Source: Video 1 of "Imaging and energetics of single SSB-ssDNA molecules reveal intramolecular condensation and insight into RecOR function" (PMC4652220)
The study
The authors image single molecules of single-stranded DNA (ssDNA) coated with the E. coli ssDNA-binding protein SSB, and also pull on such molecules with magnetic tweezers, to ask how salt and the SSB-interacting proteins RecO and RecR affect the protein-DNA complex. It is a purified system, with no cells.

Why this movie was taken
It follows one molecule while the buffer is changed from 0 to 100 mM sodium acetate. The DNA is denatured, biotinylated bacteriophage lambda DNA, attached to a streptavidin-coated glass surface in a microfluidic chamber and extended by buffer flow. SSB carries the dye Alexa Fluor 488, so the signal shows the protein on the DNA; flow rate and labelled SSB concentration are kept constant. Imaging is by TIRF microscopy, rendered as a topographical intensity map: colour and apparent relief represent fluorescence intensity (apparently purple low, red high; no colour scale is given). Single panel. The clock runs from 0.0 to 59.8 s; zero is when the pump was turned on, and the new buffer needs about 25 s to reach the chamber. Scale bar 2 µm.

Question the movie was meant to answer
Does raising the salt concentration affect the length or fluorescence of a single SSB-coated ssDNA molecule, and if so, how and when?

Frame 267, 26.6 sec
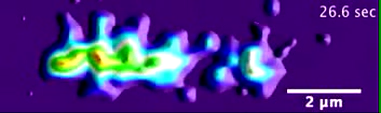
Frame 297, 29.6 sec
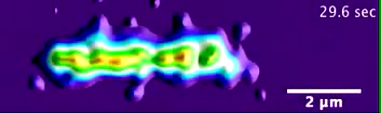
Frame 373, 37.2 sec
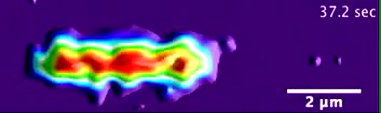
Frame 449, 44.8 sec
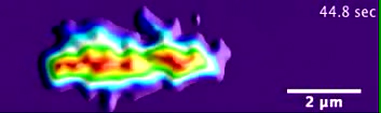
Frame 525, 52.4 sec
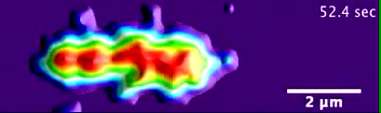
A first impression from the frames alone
Salt is followed by lasting compaction of about 35% with no obvious loss of SSB signal. Seen: visible length falls from about 7.0 µm to about 4.5 µm, starting near the expected buffer arrival. The shorter molecule is then near the top of the intensity map along most of its length for over 20 s. Known: a pure shift from the 35- to the 65-nucleotide mode lets fewer tetramers fit, so signal should fall. Inference: tetramers may be largely retained, with the coated strand folding through tetramer-tetramer contacts or reduced charge repulsion, on top of or instead of tighter wrapping. Free labelled SSB in the buffer, chain height in the TIRF field and saturation of the map could each hide loss.

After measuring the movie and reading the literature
Salt shortens SSB-coated DNA without obvious protein loss
When salt reaches a single DNA strand coated with the protein SSB, the coated strand shrinks by about a third and stays short with no obvious loss of protein glow, which is the main result the source paper already reports.

Two tests could not be run: raw intensity against length, since the movie is a clipped colour map, and a constant-salt control, since none exists. What follows is limited by that.

SSB coats single-stranded DNA and wraps it more fully as salt rises. The first reader saw a coated molecule shorten by about 35% at salt arrival while staying bright, and suggested that tetramers stay on and the fibre folds.

The shortening is real: in this molecule the late length is 0.65 of the early length, interval 0.63-0.66, with onset at 24.5 s. It occurs in 3 of 3 molecules across three movies and reverses in 2 of 2 where salt was removed. Against a purely salt-driven view, Video 2 had shortened 7% before salt arrived, and this molecule drifted slightly shorter too. Brightness is weaker evidence: a colour-scale total rises about 7% with 19% of late pixels clipped. A modest loss is not excluded.

One detail was missed. The free end brightens abruptly at 18.3 s; at 25.3 s this ends in the largest one-frame drop of the first 30 s, and the end retracts by over a micrometre. An earlier bright episode near 4 s lay at the same place. A tip sticking to the glass and letting go is the likeliest reading, but it is one molecule, and its low jitter is no proof because the late molecule jitters as little. It affects the timing of onset, not the final length.

The source paper reports the finding itself: this molecule's length and flat fluorescence and 20 more molecules. Without free SSB about 20% dissociates at 100 mM and about 60% at 400 mM, so constant signal means loss balanced by rebinding, not fixed tetramers. It proposes contacts between tetramers, from 13-fold shortening against a 1.7-fold footprint change and from wild-type protein in tweezers. That mechanism is inferred; these movies do not test it.

Two cautions remain. The 1.5-fold shortening here is within the 1.6-fold the paper quotes for wrapping, so extra folding in this movie rests on constant signal, and I found no Alexa 488 brightness calibration, while the fluorescein probe brightens about twofold. The same scale bar reads 2 um in the movie and 1 um in Figure 1C, so only ratios are safe.

Nearest paper opened: the source. Verdict: observation confirmed, interpretation partly supported, both its headline. Only the tip release and the scale conflict are additions.

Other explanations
1. Pure wrapping-mode shift, about 15%. For: footprint about 43 to about 60 nt by 100 mM (read from figure) suffices for 1.5-fold. Against: about 28% fewer tetramers should fit, while the paper's signal is flat; it fails at 400-750 mM.
2. Net SSB loss of 20-30% hidden by a brighter dye, about 15-20%; can coexist with the main explanation or with rival 1. For: the fluorescein version brightens about 2-fold from 0 to 100 mM in bulk and 1.8-fold per molecule. Against: authors say that result should not be confused with Alexa 488. Open.
3. Chain moves closer to the glass in the TIRF field; can bias brightness but does not explain reversible shortening. Body signal rose 12% in the bright-tip phase before salt, so such a bias is plausible.
4. Release of a stuck free end. Explains the abrupt first step at 25.3 s (about 75%; 1 event; a focus change or a transient SSB clump at the tip are alternatives). It does not explain the rest: free length before sticking was about 6.7-7.0 um, final 4.5 um.
5. Flow drop or drift: some pre-salt shortening exists (7% in Video 2, slight here), so a small part may be flow; not the whole, given reversal and N=20. Under 5%.
6. DNA secondary structure after SSB loss: under 5%; no hysteresis with SSB below 750 mM.

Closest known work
PMC4652220 (opened; source): same molecule, same shortening, same signal, same proposed folding. Nothing in the first reader's claim is left as new; only the tip release and scale-bar conflict are additions.
PMC7897507 (opened, keyword passages): many E. coli SSB on long ssDNA under tension; extension depends on free SSB concentration. Same theme of dynamic SSB density setting length; differs in varying protein and force, not salt.
PMC3912175 (opened, keyword passages): RPA-ssDNA curtains; exchange needs free protein, and loss of signal by moving out of the evanescent field is considered. Different protein; no salt-driven shortening in the passages read.
PMC4582245 (not opened, abstract only): wrapping states of one tetramer under force.
PMC11947617, PMC12143593 (not opened, abstracts only): SSB condensation through disordered regions; a lead only.
Hamon 2007, Schaper 1991 (not opened; as cited in the source): AFM 1.6-fold contour change; sedimentation tracking salt.

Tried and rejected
Integrated intensity from the colour map: rough only, since 19% of late molecule pixels are clipped and linearity is unknown. Widths at fixed colour levels as a way round clipping: profiles broadened too much for a fixed point-spread reading, so no number claimed. Background spots in Videos 2 and 3 as intensity standards: contrast appears to vary and weak spots fall to near zero. Low jitter as proof of sticking: rejected, because the late molecule jitters equally little. Frame duplication: none found.

